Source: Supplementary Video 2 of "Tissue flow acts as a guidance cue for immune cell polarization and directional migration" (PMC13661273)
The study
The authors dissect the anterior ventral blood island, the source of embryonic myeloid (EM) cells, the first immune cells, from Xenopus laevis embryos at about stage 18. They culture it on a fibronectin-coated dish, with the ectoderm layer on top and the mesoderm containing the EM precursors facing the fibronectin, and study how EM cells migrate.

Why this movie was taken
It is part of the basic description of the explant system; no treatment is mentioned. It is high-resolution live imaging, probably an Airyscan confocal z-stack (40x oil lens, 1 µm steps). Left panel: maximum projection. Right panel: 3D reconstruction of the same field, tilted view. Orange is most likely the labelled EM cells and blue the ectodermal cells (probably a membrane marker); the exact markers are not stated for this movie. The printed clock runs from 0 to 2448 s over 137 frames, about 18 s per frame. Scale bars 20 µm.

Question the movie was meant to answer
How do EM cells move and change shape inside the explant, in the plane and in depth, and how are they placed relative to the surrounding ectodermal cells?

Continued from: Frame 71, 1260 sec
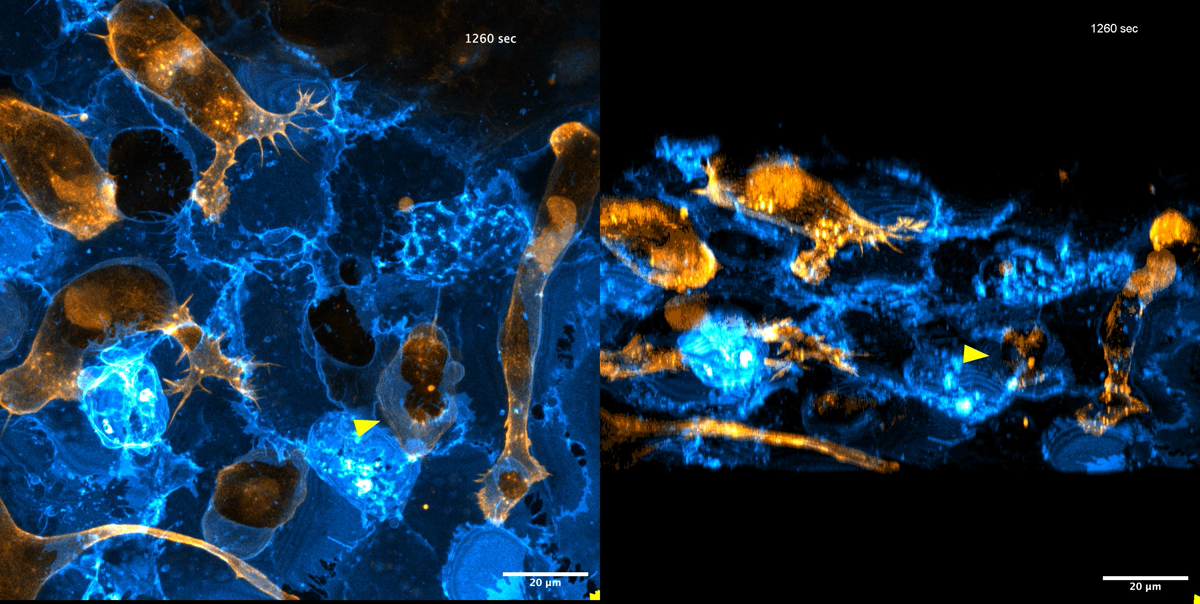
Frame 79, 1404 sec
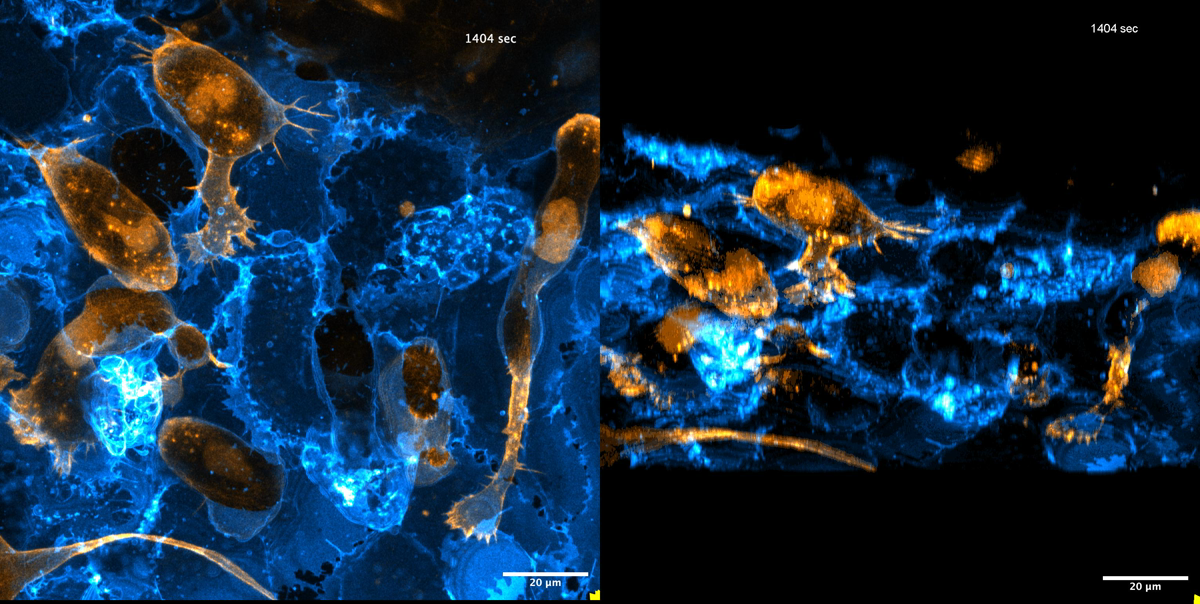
The EM cells now favour one front over another, and bodies and nuclei follow. The upper EM cell absorbs its original front, leaving spikes, while the foot it built second opens into a broad fan about 10 µm further on. Its nucleus follows about 12 µm and its rear tapers onto short retraction fibres, so rear contraction probably pushes the body toward the surviving foot.

The blunt-fronted EM cell glides about 20 µm past its barely labelled neighbour, nucleus close behind the front, until it meets the strap-shaped cell. That cell withdraws its reopened spiky foot to a rounded stump as its opposite foot spreads around the blebbing ectodermal cell, reversing its route again.

The oval EM cell repolarises: a ruffle appears by 1314 s, then the body moves about 11 µm that way. Its pale skirt carries EM label and trails behind, so it is the cell's own rear, overlapped by ectodermal membrane. The rounded EM cell moves only about 5 µm under similar cover; by 1404 s a second ectoderm-free patch opens over its front. The branched cell's lower foot fans forward, but its nucleus stays in the upper arm.

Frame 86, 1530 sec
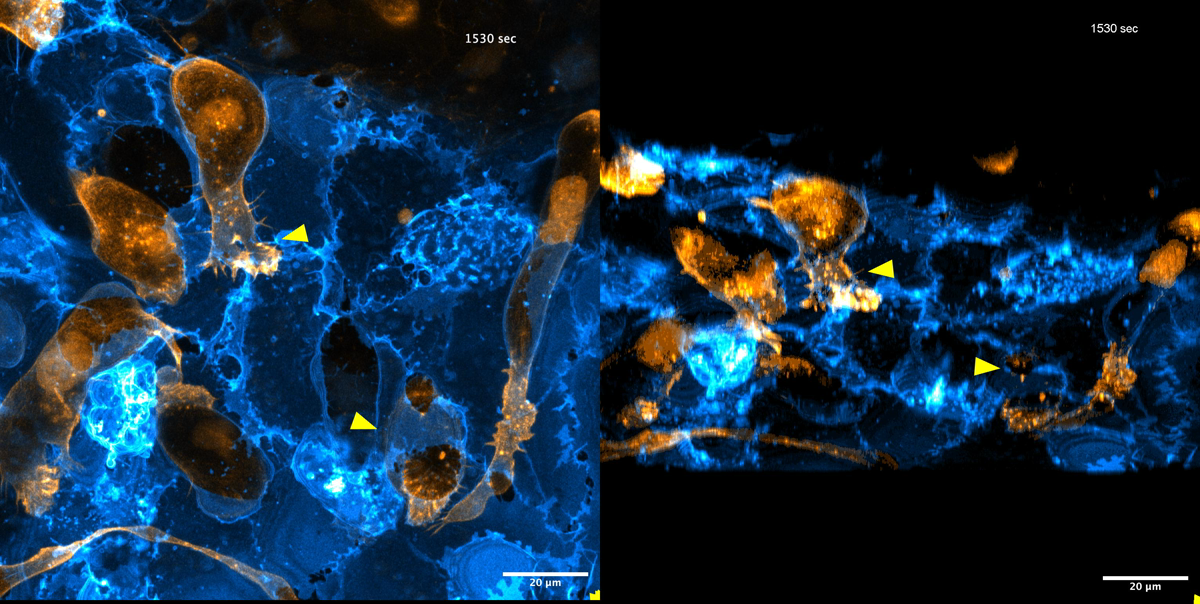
The rounded EM cell now travels on while ectodermal membrane spans its middle. Seen by its own label it is one continuous oval, never under about 14 µm wide across its middle, which advances about 9 µm and builds a bright, spiky front. Its two dark, granular 'lobes' are patches free of ectodermal membrane: the rear one shrinks from about 110 to 30 µm² and the front one grows to about 115 µm². The apparent waist (arrowhead) is therefore where an ectodermal sheet crosses over or under the cell, leaving one gap in the ectoderm for the next.

The upper EM cell absorbs its leftover side spikes, widens its neck and gathers its foot into a bright, knobbly ruffle (other arrowhead), also overlapped by ectoderm. Its nucleus follows only about 5 µm, still behind the neck.

The strap-shaped cell thins its stump to a curved thread as its opposite foot moves about 13 µm further. The blunt-fronted cell shortens against it: its rear gains about 9 µm while its front barely advances and turns ragged.

The branched cell's lower foot becomes a smooth tail and spikes crowd its mid-stalk, while its nucleus, already in the upper arm, moves about 5 µm further up. The oval cell grows a ruffle beside the blebbing ectodermal cell.

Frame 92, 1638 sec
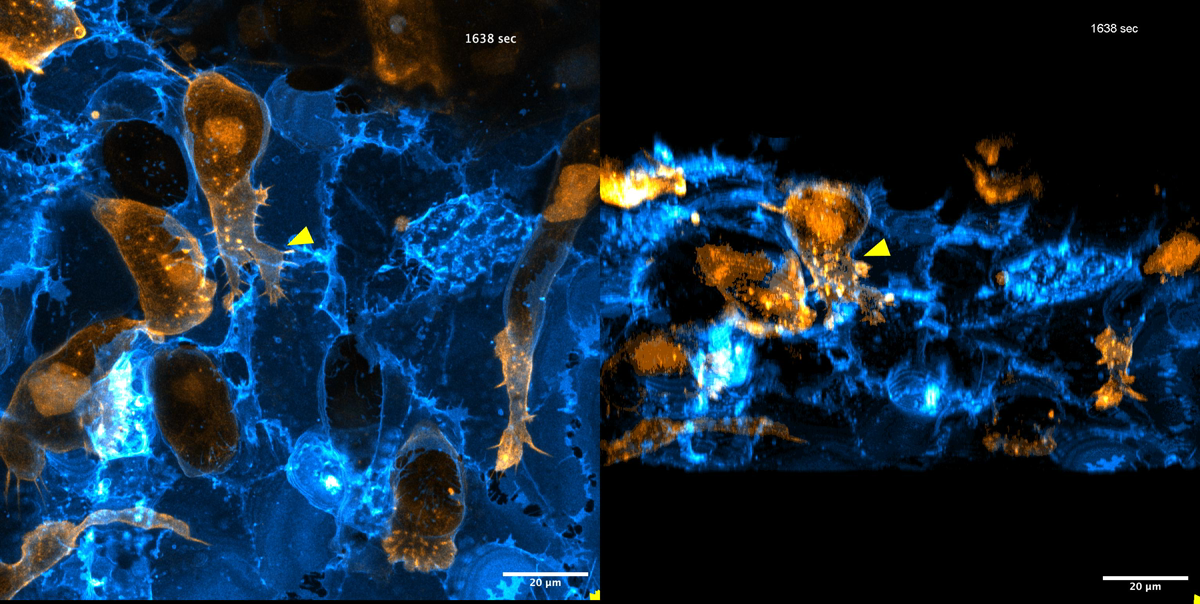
The EM cells now convert rear release into movement, settling several contests. The rounded EM cell advances about 10 µm at both ends and opens a broad ruffle. Its rear ectoderm-free patch closes by 1584 s as the front one doubles to about 260 µm², so overlap by ectoderm falls from about 70% to below 50%: the cell is emerging from beneath or above a sheet into the next gap. The pale envelope behind is its own trailing part, still overlapped.

The branched cell withdraws its lower tail by about 20 µm, leaving a spiky tip, while its nucleus shifts slightly further up: the lower arm is now acting as a rear. The central cell's long arm recoils over 20 µm, mostly after 1584 s, and its opposite side thickens, suggesting that contraction returns cytoplasm there after adhesion fails.

The strap-shaped cell absorbs its curved thread; its nucleus moves about 6 µm away from the blunt-fronted cell, which spreads a curved ruffle into the space between them. A thin, ruffled sheet of the strap-shaped cell overlaps the blebbing ectodermal cell. The upper EM cell splits its knobbly ruffle into spiky branches, with its nucleus still behind the neck.

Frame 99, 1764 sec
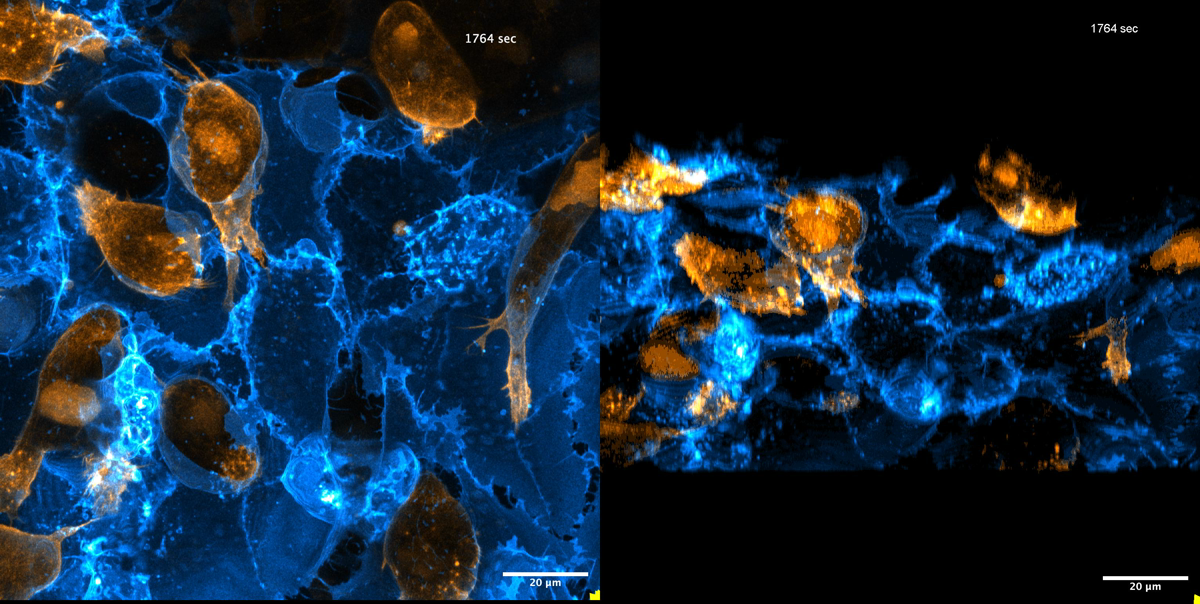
The blunt-fronted EM cell now reverses polarity after its prolonged meeting with the strap-shaped cell. It withdraws its ruffle about 9 µm from the contact, while its former rear grows spikes by 1692 s and a dense ruffle by 1764 s. Contact inhibition is a possible cause, though one delayed encounter cannot show it. The strap-shaped cell elongates as a spiky front, part of its own sheet, moves down over the blebbing ectodermal cell.

The upper EM cell folds its spiky branches together and shortens its foot, but its nucleus barely advances and its body rounds, so that front failed to pull it through the neck. The pale rim now around its body carries EM label, so ectoderm overlaps its edges. The branched cell's mid-stalk fan likewise peaks near 1674–1692 s and collapses to a spur, as its lower tail retracts about 10 µm.

The rounded EM cell brings its rear forward about 13 µm and leaves most of its ectodermal cover behind. The central cell's long arm snaps back to a single fibre, and the oval cell extends a granular, spiky tip. Another EM cell crawls in at a different depth, spiky end leading.

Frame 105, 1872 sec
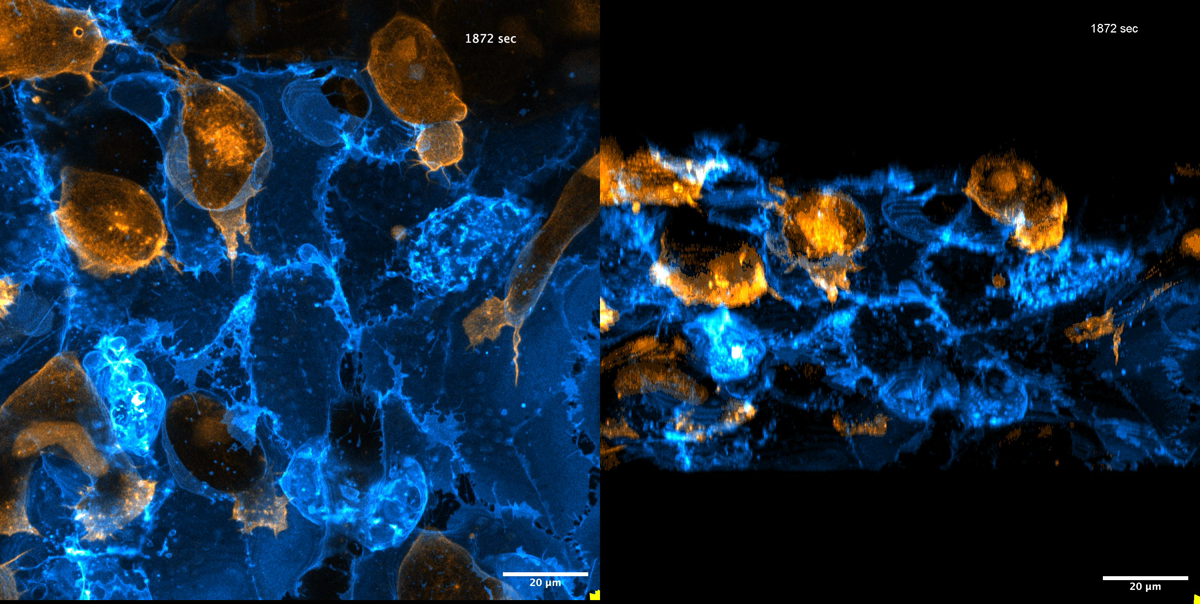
The strap-shaped EM cell now draws its nucleus into its advancing arm. Its upper rear recedes about 14 µm into a peak, while the oval nucleus stretches from roughly 14 to over 20 µm and bends beside the blebbing ectodermal cell. One end points toward the ruffled foot, the other toward the opposite arm, so pull from both arms is probably deforming it.

The blunt-fronted cell completes its reversal: its former front retracts about 11 µm to a short fibre as the body moves away. It then loses its new ruffle and rounds up, so the turn has not yet produced a lasting front.

The EM cell that recently crawled in pushes out a spiky tip that swells by 1818 s into a rounded lobe beyond a narrow neck, with its nucleus still behind. The oval cell likewise fans out a ruffle without much body movement.

The branched cell's spur, which I took for a collapsed fan, reopens into a foot as its lower tail thins to a thread. The upper EM cell's foot keeps shrinking.

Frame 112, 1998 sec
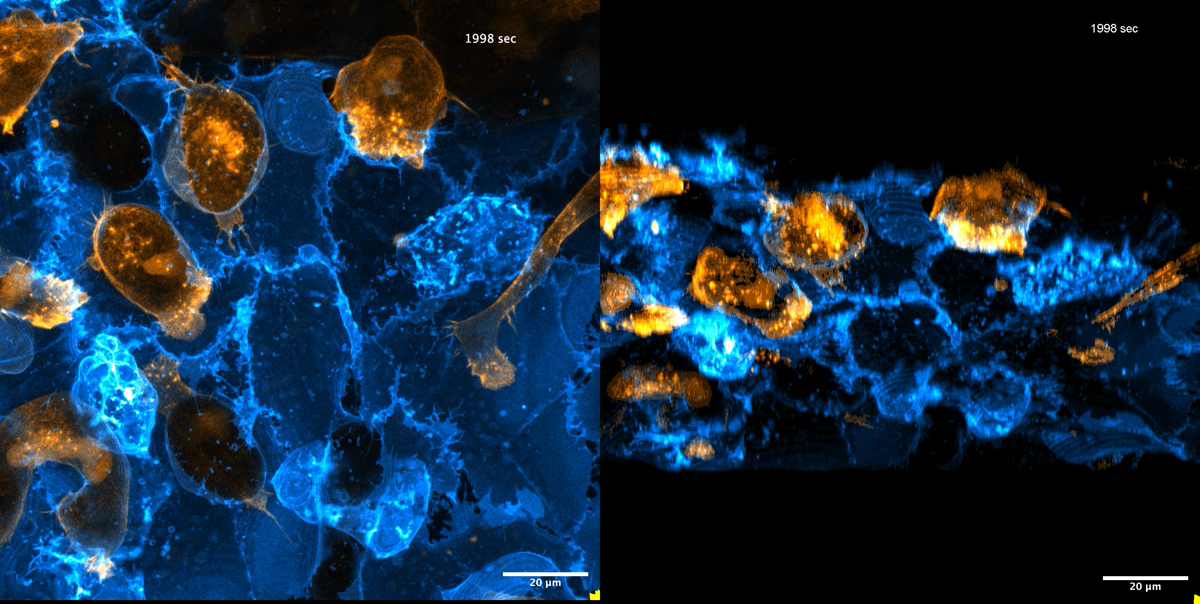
Several EM cells now replace a failed front with one at another site. The blunt-fronted cell stays round until about 1908 s, then builds a thick, ruffled lobe on the side it had just retracted from, advancing about 15 µm as its rear follows about 9 µm. Its reversal was therefore temporary. A newly arrived EM cell pushes a spiky front about 16 µm in from its other side, so repulsion is possible, but no clear contact precedes the turn.

The oval cell does the opposite: it collapses its ruffle to fibres by 1944 s and raises a lobe at its far end beside the blebbing ectodermal cell, with its nucleus still in place. The recent arrival abandons its necked lobe for a broad ruffle; here the nucleus follows about 9 µm, perhaps because no narrow neck intervenes.

The strap-shaped cell's rear peak recedes about 10 µm as its advancing arm thickens, consistent with cytoplasm being driven forward. The branched cell absorbs its tail thread and extends its spur downward, while its arm thins.

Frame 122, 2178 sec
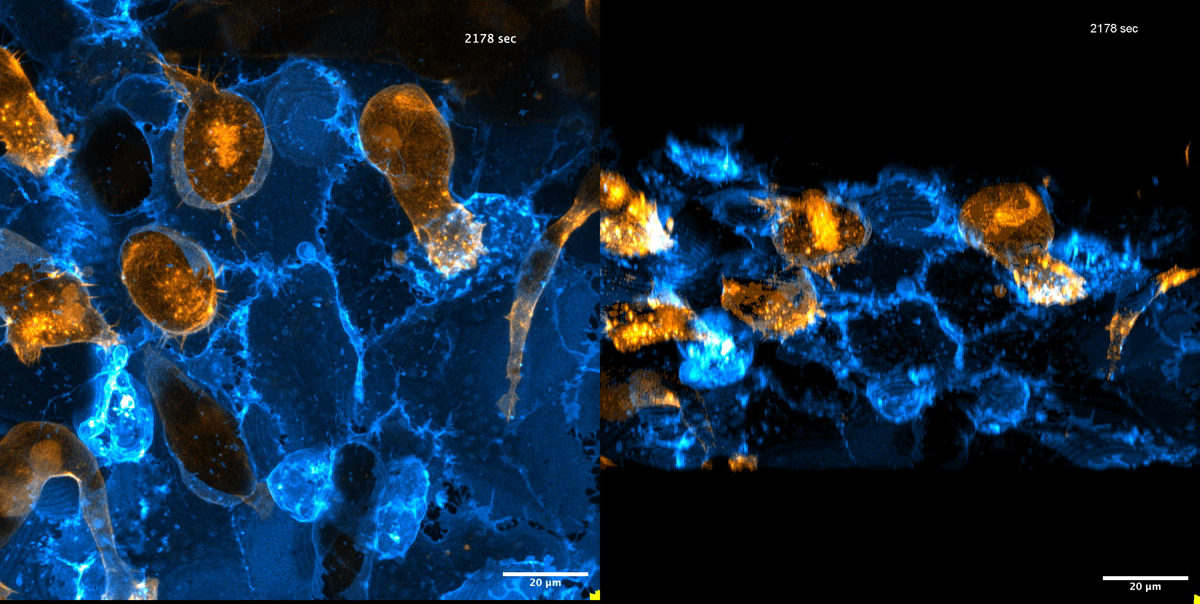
The recent arrival now turns its broad ruffle into whole-cell movement. The ruffle narrows to a lobe by about 2070 s, reaches the strongly marked ectodermal cell by about 2088 s, then spreads into a dense, knobbly foot across it. The front gains about 25 µm, while nucleus and rear follow by over 10 µm. In the tilted view the foot lies at a different depth from the body, so the cell is probably passing over or under its neighbour, pushed by rear contraction.

The strap-shaped cell lengthens its foot about 10 µm, but its arm thins and its nucleus rounds up at the arch. The thickening I read as forward cytoplasmic drive was therefore not sustained.

The blunt-fronted cell absorbs its lobe after 2088 s and rounds up again, roughly 6 µm further on. The newly arrived cell broadens toward the blebbing ectodermal cell, whose upper end narrows to a stalk, perhaps squeezed or pulled. The upper cell reduces its foot to fibres as spikes fan from its opposite end. The branched cell extends, then thins, its lower arm.

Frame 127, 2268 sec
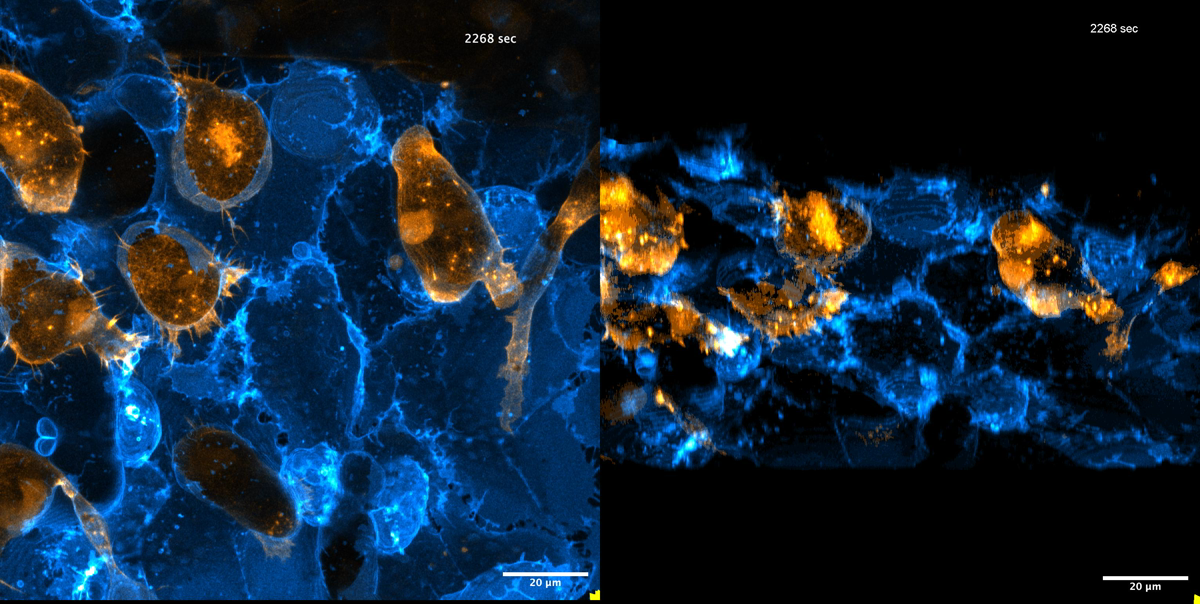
The recent arrival now moves its whole body through the path its foot opened. Cytoplasm fills the foot and erases the neck by 2232 s, the rear narrows and advances about 10 µm, and the nucleus moves roughly 20 µm forward, so rear contraction probably drives contents into the anchored front. A spiky side lobe then grows from one corner and by 2268 s meets or overlaps the branched cell.

The oval cell abandons the lobe beside the blebbing ectodermal cell: that end retracts about 20 µm as the body shifts the opposite way, so the lobe has become a rear. The blunt-fronted cell again leaves its rounded state, building a ruffle and spikes without much body movement.

The newly arrived cell extends a spiky foot over the narrowed end of the blebbing ectodermal cell, which meanwhile appears to shed two membrane-bound vesicles; damage is possible, but the EM cell takes up nothing visibly. The strap-shaped cell withdraws its foot, its arm thinning as the nucleus retreats.

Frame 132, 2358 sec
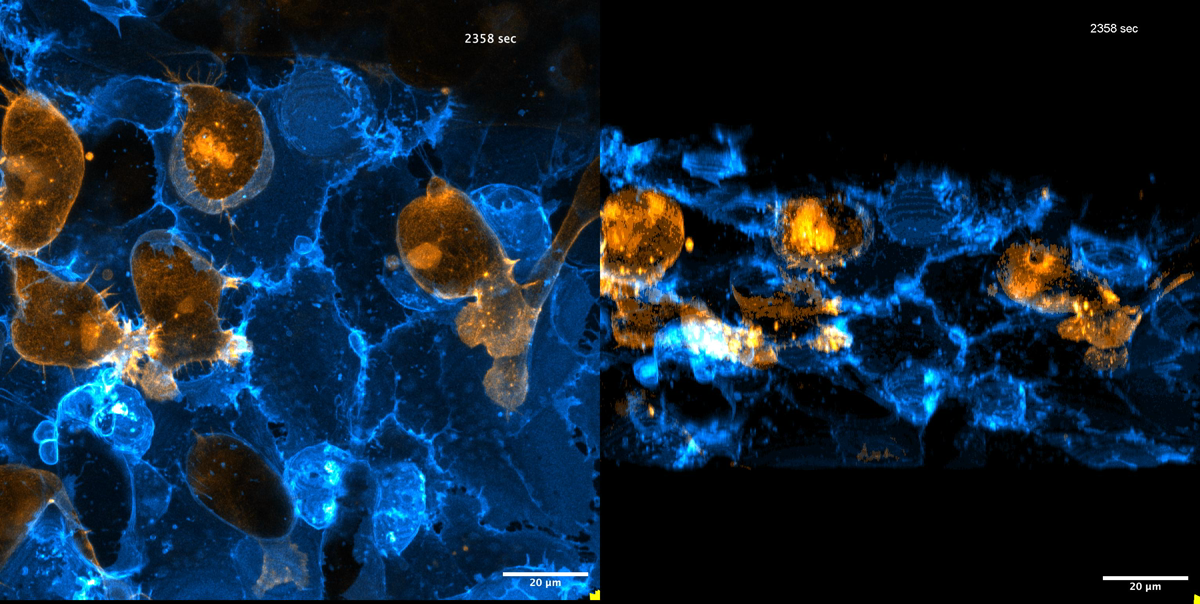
Two EM cells now bring their fronts together over one ectodermal neighbour. The blunt-fronted cell spreads its ruffle into a dense foot by 2322 s and advances about 14 µm, reaching the newly arrived cell's foot. Its trailing edge stays put, so it has stretched rather than translocated. In the tilted view the feet form a layer at a different depth from the rounded bodies, probably meeting over or under the blebbing ectodermal cell. That cell's two vesicles show no bright link to it until about 2304 s; it then widens and arches toward them, and by 2340 s they are joined again. They may have been blebs on a faint tether, or shed fragments that the cell has met again.

The recent arrival draws its rear in about 13 µm, leaving a small knob and fibres; its nucleus follows about 7 µm while its side lobe fans out, consistent with rear contraction feeding the front. The lobe overlaps the branched cell's thinning arm, whose spiky tip gives way to a smooth, rounded lobe of uncertain ownership. The strap-shaped cell's arm collapses to a thread, continuing its withdrawal.

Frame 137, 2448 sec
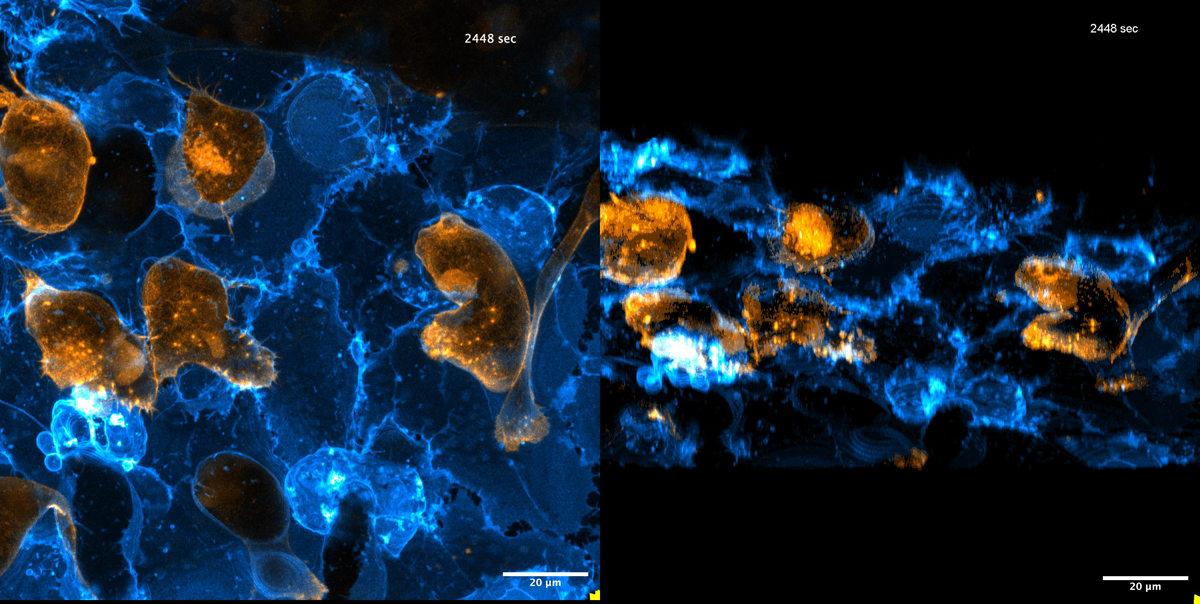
The recent arrival now brings its whole body through the path opened by its front. By about 2394 s its lobes merge into one broad, granule-rich front and its neck fills. Rear and front then each advance roughly 8–10 µm and the nucleus about 9 µm, consistent with rear contraction feeding the front. The cell bends around a sharp notch, with its nucleus close by, so an obstacle may be indenting it there.

The smooth lobe of uncertain ownership proves to be the branched cell's foot: it moves about 12 µm on, opening into a spiky fan on a taut stalk, so its lower route is active again.

After the fronts meet, the blunt-fronted cell appears to withdraw its shared lobe and lengthens its opposite foot about 9 µm. The newly arrived cell advances into that place, its nucleus following about 11 µm. Contact inhibition could explain the first cell but not the second. The blebbing ectodermal cell's vesicles stay joined to it, which fits tethered blebs but does not exclude renewed contact, and the EM cells take up none of them.

